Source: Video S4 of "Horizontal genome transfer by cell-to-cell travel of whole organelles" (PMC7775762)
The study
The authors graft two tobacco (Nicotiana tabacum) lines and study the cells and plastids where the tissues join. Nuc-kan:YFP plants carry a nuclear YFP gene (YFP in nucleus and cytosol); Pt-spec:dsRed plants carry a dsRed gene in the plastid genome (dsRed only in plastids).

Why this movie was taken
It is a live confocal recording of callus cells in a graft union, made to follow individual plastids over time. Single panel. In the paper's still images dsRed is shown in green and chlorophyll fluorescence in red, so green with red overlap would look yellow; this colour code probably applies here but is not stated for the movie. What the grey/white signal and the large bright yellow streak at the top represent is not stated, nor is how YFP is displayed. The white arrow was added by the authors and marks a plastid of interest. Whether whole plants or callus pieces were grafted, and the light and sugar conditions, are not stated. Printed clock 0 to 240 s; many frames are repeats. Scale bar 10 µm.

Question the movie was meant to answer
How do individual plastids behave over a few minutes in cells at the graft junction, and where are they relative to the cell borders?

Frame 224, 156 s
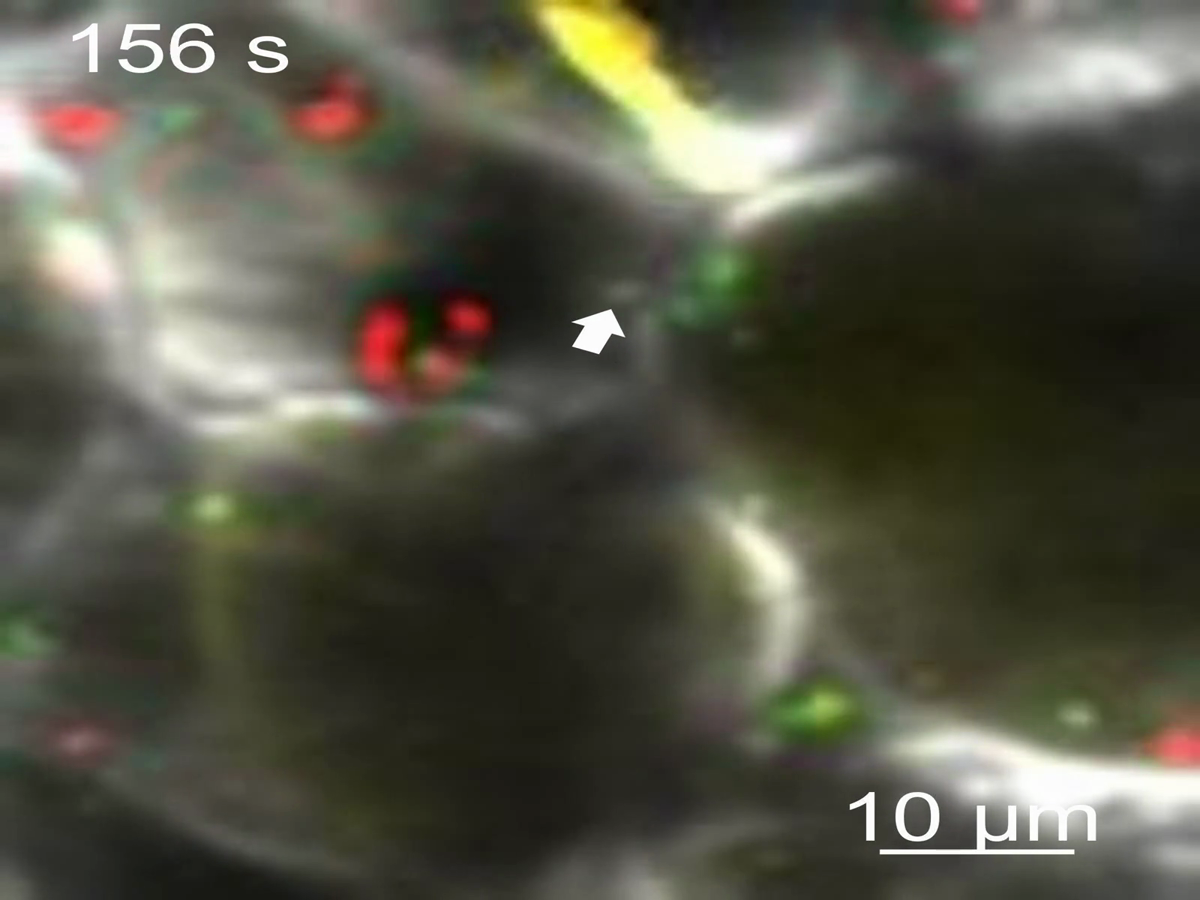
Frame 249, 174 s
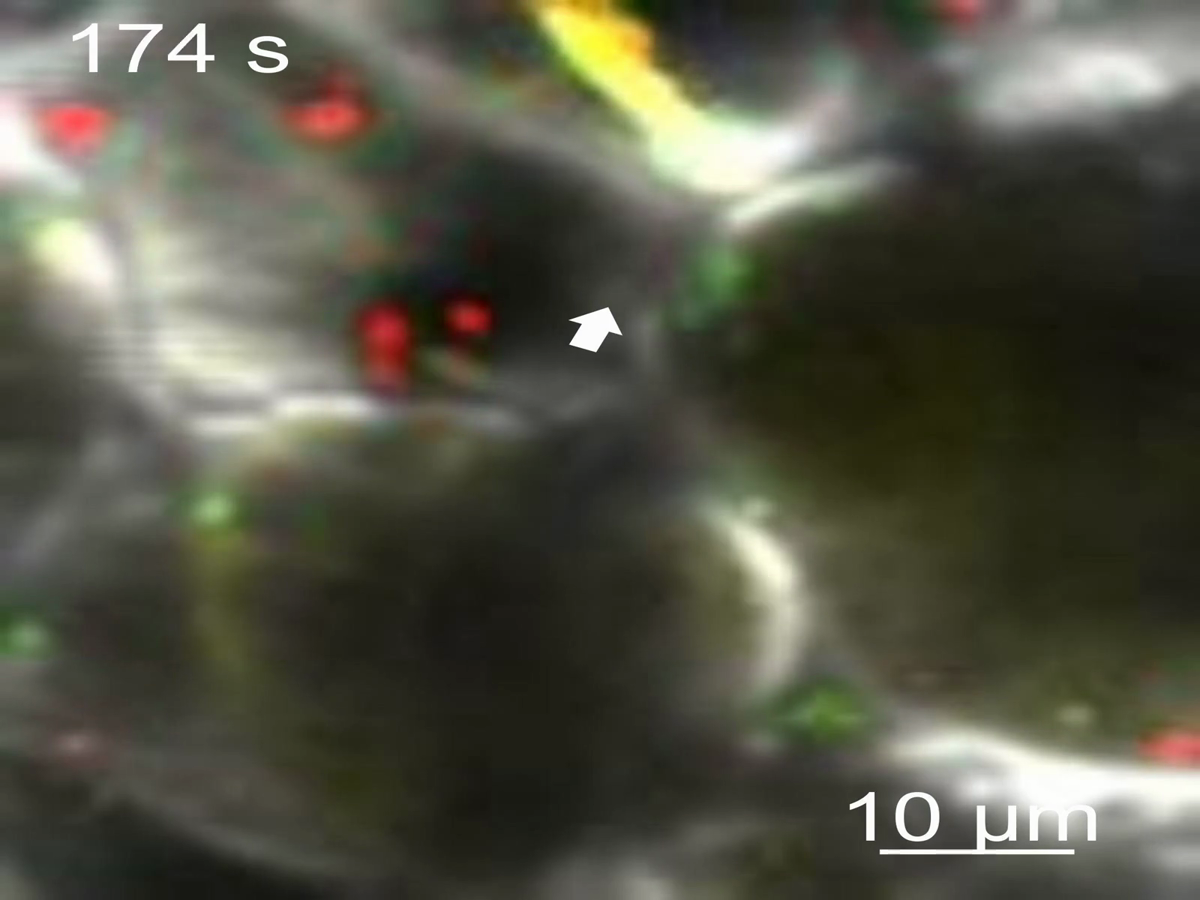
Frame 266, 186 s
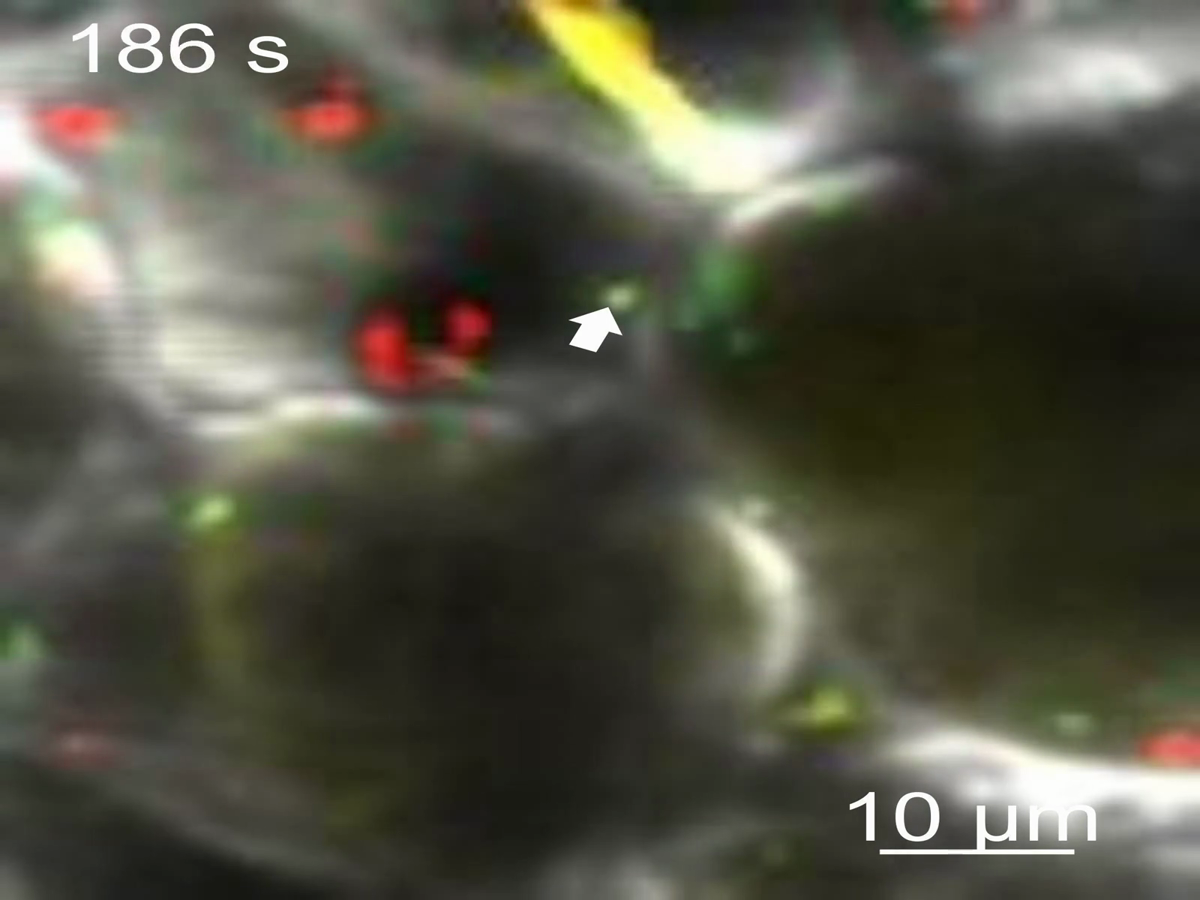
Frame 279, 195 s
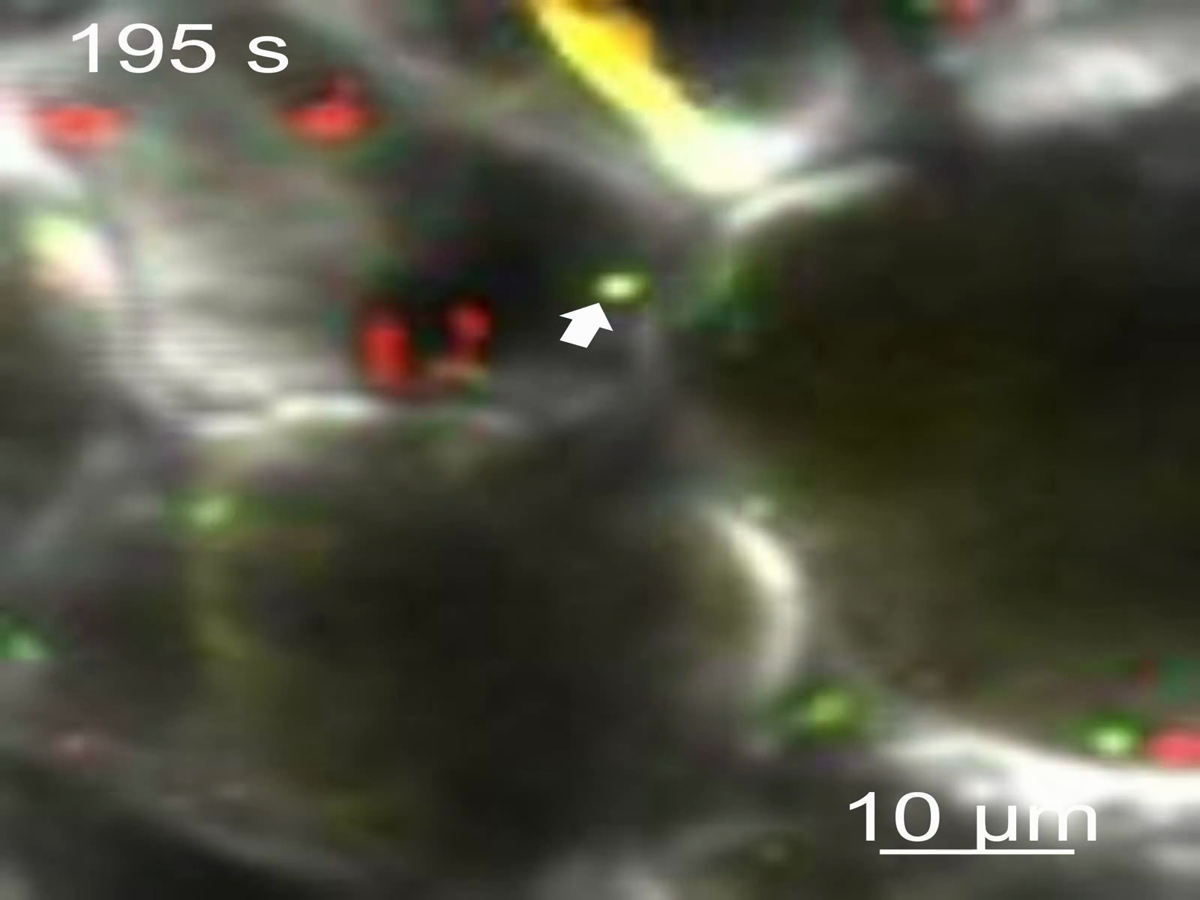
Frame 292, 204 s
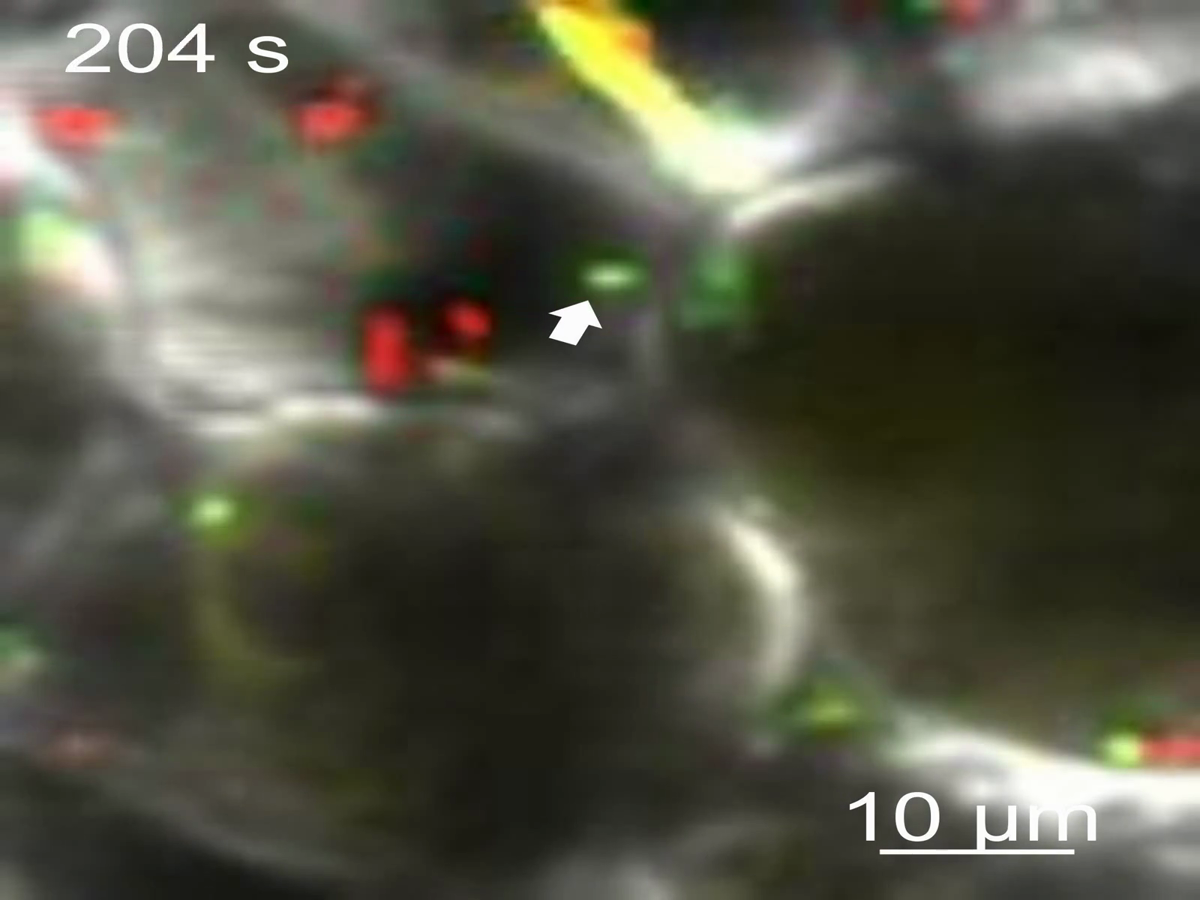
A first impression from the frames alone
A tagged rod appears across the border without the neighbouring dsRed plastid visibly losing material. Seen: no body is visible here at 150 s. A faint speck appears at 153-156 s, is lost by about 174 s, returns by 183-186 s, and is a compact body from 189 s to the end. By eye the original plastid's dsRed does not fall as the rod brightens, a gap of about 1-3 µm remains, and no strand joins them. Known: ordinary plasmodesmata are far too narrow for a plastid, and plastid genomes do cross graft junctions. Inference: a small plastid or fragment may have crossed earlier or out of plane, leaving the large donor plastid in place (budding or fragmentation and not whole-organelle migration). A resident tagged plastid moving into focus fits about equally well. The two-step appearance at one site would be informative if it is real re-entry.

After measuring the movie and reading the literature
Tagged plastid rod appears across the border
In one movie, a small tagged plastid appears on the far side of a cell border after a faint first glimpse, but the plastid it is said to come from had dimmed by half or more beforehand, and whether anything crossed cannot be seen.

What is missing comes first. Deciding where the rod came from needs a z-stack, raw channels or a photoconverted donor. This clip is one merged plane of one event, so origin and mechanism stay untested.

The authors present the clip as a plastid crossing between callus cells. The first reader noticed that the traveller appears as a rod while the original stays put, and suggested a fragment. The rod is real. Its site is at background until 150 s. A faint, nearly grey speck shows at 153-159 s, is lost by 162 s, returns within about 0.3 um at 183 s, and is bright from 189 s on. A gap of 2.3-3.1 um remains and no strand is visible. Walls stay registered and sharp. The speck is too pale to be called dsRed.

The claim that the donor loses nothing is only half right. Across the rod's arrival its green signal does not change in 5 of 5 measuring boxes. But before about 130 s it had fallen by 57-64% in 5 of 5 boxes, and its red-channel signal by about 88-100%, while 2 of 2 control bodies show no such fall. The donor also moved, so dimming may be material leaving, or the bright part leaving the plane.

Did the missing part become the rod? The rod has a comparable colour, but its share of the lost green is 65-75% by one method and 34-47% by another. That is weak evidence. A green-plus-red body is ordinary here, and 2 of 5 other places tested also gained a tagged body during the movie, at 144 s and 189 s. Green-yellow signal lies beside the upper cell's red plastids before the rod. S3, the same field, shows similar signal there and another tagged plastid entering that cell in one piece. So a plastid already present, drifting into the plane, is at least as likely as the crossing the authors describe, and a fragment from an undiminished donor is less likely. Autophagy buds lack chlorophyll, which the rod's red signal appears to show.

A source that persists without loss while a body appears beyond a wall was seen in 1 of 2 other transfer movies, S5.

Fig. 8B middle already prints this event, remnant included but undiscussed. What is added is a caution about one event: it shows neither the transit of a whole plastid nor budding. The paper's wider case rests on genetics, mixed cells, pores and DNA staining and is not touched by this.

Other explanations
(1) The authors' reading, out-of-plane crossing by the main, red-bearing part of the donor: about 36%. For: the donor lost 57-64% of green and nearly all red before about 130 s, and a body of comparable colour then appears by the border; S3 shows a body entering this cell. Against: a delay of about a minute, no crossing seen, and the rod carries only 34-75% of the lost green depending on method; the donor moved, so its dimming may be a plane change. (2) The first reader's reading, a fragment or bud crosses and leaves the donor essentially undiminished: about 12%. For: no green change across the rod's arrival in 5 of 5 boxes; S5 looks similar. Against: the donor was not undiminished over the movie; the rod has red-channel signal, whereas autophagy buds carry stroma without chlorophyll (red as chlorophyll is inferred from the paper's colour code). (3) Artefact (bleaching, jump, splice, compression): about 5% for the rod; the grey 153 s precursor could be an unrelated object. (4) A rod lying above or below the cell: untestable here, overlaps with the leading reading.

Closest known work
Nearest: PMC7775762 (opened, source): same event, read as whole-plastid transfer. What is left as new is only the measured donor dimming before the rod, its constancy during arrival, and the faint precursor. PMC11542923 (opened, passages): sugar-starved Arabidopsis chloroplasts release stroma buds within minutes while the parent persists; differs, since the buds lack chlorophyll, stay in the cell and go to the vacuole. PMC8138938 (opened, passages): tobacco meiocyte nuclei send protuberances through wall channels, and plastids lie in such channels; different tissue and organelle, fixed material. PMC3530832 (opened, passages): proposes a stromule route between cells in virus-infected epidermis; no organelle transfer. Searches of titles and abstracts found no later re-analysis.

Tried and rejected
General bleaching as the cause of donor dimming: not supported (2 of 2 controls show no fall over 0-129 s). Donor dimming as an effect of box placement: rejected (5 of 5 boxes). Stage jump at 183-189 s: a 2 px shift in a check was not reproduced by regional registration. Ordering S3 and S4 by wall drift: inconclusive (registration correlation 0.72). Donor-rod anticorrelation after 189 s: none (rho 0.12). A close donor-rod mass balance, argued in my first draft: weakened, because it fell to 34-47% of lost green with a threshold.

